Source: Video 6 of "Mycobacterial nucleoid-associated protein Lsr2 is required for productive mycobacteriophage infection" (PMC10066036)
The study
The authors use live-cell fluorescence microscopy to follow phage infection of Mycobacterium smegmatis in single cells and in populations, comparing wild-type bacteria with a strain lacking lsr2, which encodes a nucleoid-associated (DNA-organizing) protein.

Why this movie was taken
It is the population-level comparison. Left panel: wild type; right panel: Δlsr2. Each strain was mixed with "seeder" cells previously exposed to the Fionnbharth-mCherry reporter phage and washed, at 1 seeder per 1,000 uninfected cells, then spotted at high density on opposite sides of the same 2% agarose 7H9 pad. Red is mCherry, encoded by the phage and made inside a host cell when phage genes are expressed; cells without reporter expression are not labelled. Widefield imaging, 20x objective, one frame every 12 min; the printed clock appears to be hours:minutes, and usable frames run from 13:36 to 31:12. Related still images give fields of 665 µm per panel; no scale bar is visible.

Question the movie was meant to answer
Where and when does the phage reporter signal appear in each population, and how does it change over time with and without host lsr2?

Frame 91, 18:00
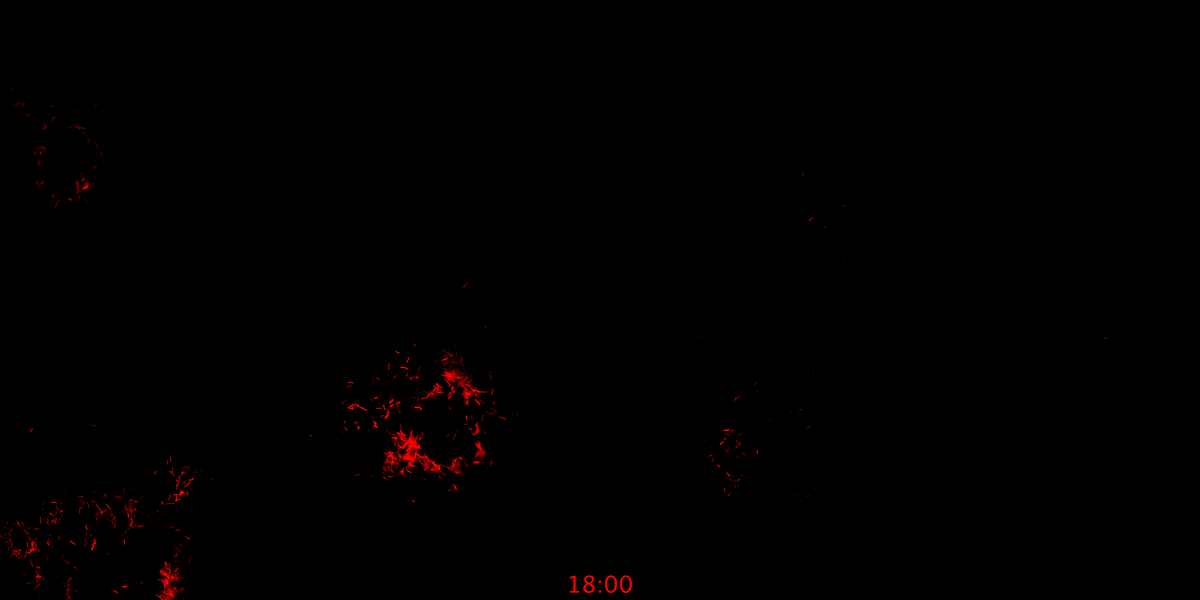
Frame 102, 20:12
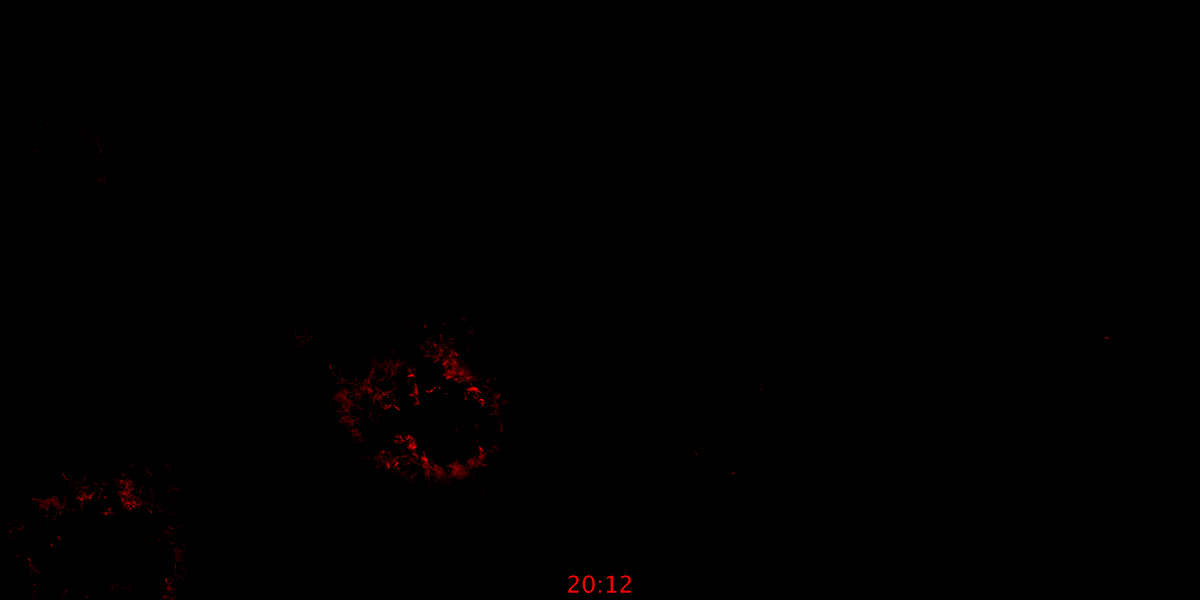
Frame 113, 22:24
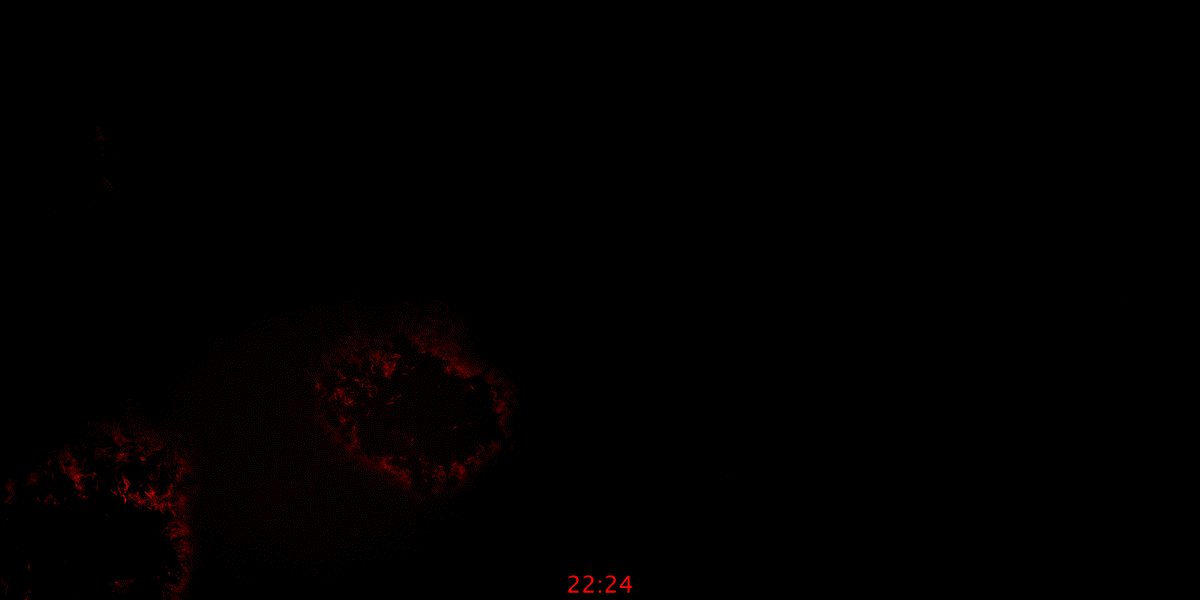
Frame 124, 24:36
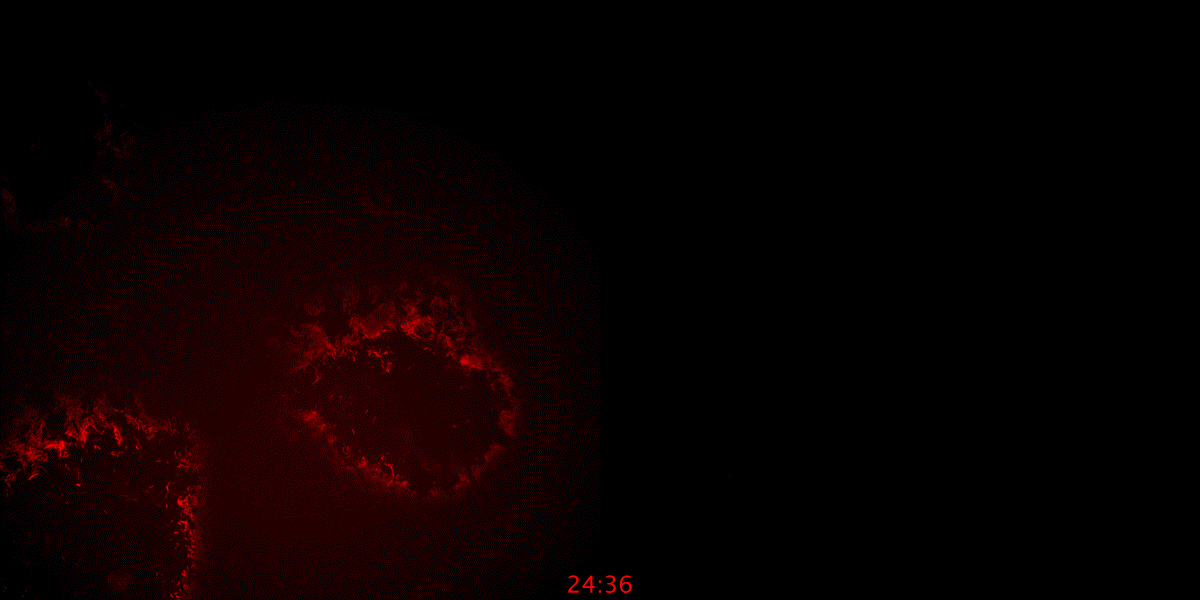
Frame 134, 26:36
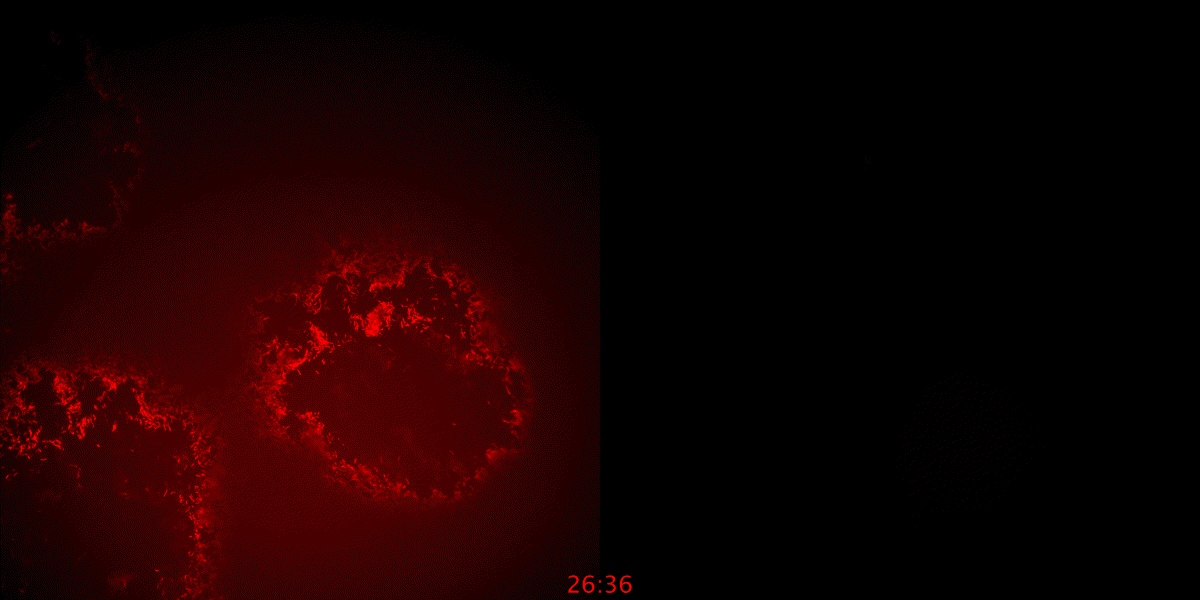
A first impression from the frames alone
A wild-type focus goes nearly dark for hours, then relights close to where it stopped. Seen: the small ring present at 18:00 is almost undetectable from about 20:12 to 22:00, then returns as arcs by 23:36-24:36. Its right and lower edges lie only slightly beyond their 18:00 positions (roughly 15-25 µm by eye). Isolated rods elsewhere stay bright for about two to three hours, so the gap is longer than one visible expression period. Inference: phage may have waited in starved hosts (a stalled or pseudolysogenic state), or infection continued below detection. A front spreading unseen at the usual pace should have moved farther.

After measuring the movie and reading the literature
A plaque edge dims; one side stays lit
One small zone of phage infection faded for about four hours and then brightened again, but its right-hand edge stayed faintly lit throughout, so a complete halt is not shown; local shortage of bacteria and a movie display that hides weak signal are the likelier reasons.

What could not be tested comes first: the file holds only eight brightness levels with black cut off, there is no phase movie, and no label shows phage DNA or host growth. The cause is therefore inferred, from one focus in one movie.

Phages spread through a lawn as a moving edge of infected, red cells that burst and infect their neighbours. The reader saw one wild-type focus vanish and relight close to where it stopped, and proposed that phage had waited in starved bacteria.

The fading is real. Lit pixels fell from 592 at 18:00 to 14 at 21:36 and rose to 352 by 23:36. By 23:24 the edge had moved 17-22 um in three sectors and 31 um in the lower one.

The darkness is partial. Upper-right, right and lower-right sectors are lit in 13 of 13 frames (102-114), sometimes by only two pixels; the lower and left sectors are lit in 5 and 4 of 13. An empty patch stays at zero when sampled. The lower-right arc creeps outward, while the other two lit sectors barely move until about 22 h. I cannot tell new infections from cells that stay red: some in Video S2 do so for hours. Relighting starts before the background halo reaches the focus, so the halo does not account for it.

Extended Data Fig. 6a, displayed brighter, shows this focus at 21 h with dim right arcs and very faint spots on the lower edge, near where the movie relights later. Its phase panels show bare agarose left of and below the ring at 17 h and a cleared area at 21 h. An edge that has killed its local hosts should dim until phage or cells cross the gap. That fits the left and lower sides. It does not explain the right side, which touched lawn.

Was the front too slow? From 18:00 to 23:24 the bottom-left plaque's right edge moved 17 um, but the mid plaque's lower and right edges moved 29 and 35 um. The upper focus is within this range, near its slow end: no clear halt, but slower than one of its two neighbours. Both neighbours dimmed about threefold and recovered, hours apart, which argues against one exposure or focus fault.

The paper labels this stage 'phage plaques forming' and does not discuss it in the passages, figures and legends read. Slower plaque growth in late lawns is known for T7 (PMC12510666); nutrient-reversible hibernation for T4 (PMC5014867). I rate this as probably ordinary plaque behaviour exaggerated by display, with a reversible stall on the lawn side unexcluded at about 10%.

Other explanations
1. Infection stalled in starved hosts (pseudolysogeny/hibernation), about 12%. For: right-hand fronts nearly static in contact with lawn; weaker signal at 3 of 3 wild-type foci. Against: signal persists on that side; the lower-right arc creeps outward; recovery without added nutrient; lawn looks denser at 21 than 17 hr. Not excluded; needs phage DNA and host-growth labels.

2. Display, focus or exposure artefact alone, about 8%. For: 8-level file, crushed blacks; brightness and contrast adjusted and a brightness-matching plug-in listed. Against: minima hours apart; Perfect Focus; arcs are also dim in the figure; relighting precedes the displayed halo.

3. Ordinary pause between infection rounds, about 10%. For: the upper focus is dark at 6.8-8.0 h and dips at 12.2-12.8 h; mid focus dark at 6.2-7.4 h; Extended Data Fig. 5f shows release over roughly 120-180 min in culture. Against: the late dip is longer than one such round.

4. Reseeding from the bottom-left plaque, under 5%. Against: relighting begins at the focus's own right edge.

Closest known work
PMC12510666 (opened, passages): nearest. T7 plaques enlarge in two phases and slow when the lawn enters stationary phase. Same: edge slows with lawn state. Different: T7, whole plates; no fade and recovery in the passages read. 
PMC5014867 (opened, passages): T4 'hibernation' in stationary E. coli, released by nutrient; bulk culture. 
PMC7035299 (opened, passages): model of phages among separated colonies. 
PMC3386622 (opened, passages): theory of clustered hosts. 
PMC10066036 (opened): source. 
PMC10117723 (not opened, search result only): Streptomyces regrowth into plaques. 
Left as new: only the time course of one fading and recovering edge in a mycobacterial pad.

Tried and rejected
CHANGED AFTER RE-CHECK: I first said the whole front is continuous; per-sector counts show this for 3 of 5 sectors only. I first said the rising halo helps relighting; halo at the focus is zero through frame 116, after relighting began, so withdrawn (a rise below the black level cannot be seen). I first used the Delta-lsr2 fade as evidence of global dimming; withdrawn. 
REJECTED MEASURES: illumination from the late Delta-lsr2 halo is black-clipped at this corner; scaling the mid ring by 0.3 minus 20 cuts its lit pixels at frame 109 from 13,015 unscaled to 123, but the factors are arbitrary; radii after about 24 h are halo-contaminated; mid-left, mid-up and bottom-left-up sectors jump between features. Two scripts stopped with errors and were rerun. 
NOT POSSIBLE: raw 16-bit data, focus log, phase movie, phage DNA label, nutrient addition.

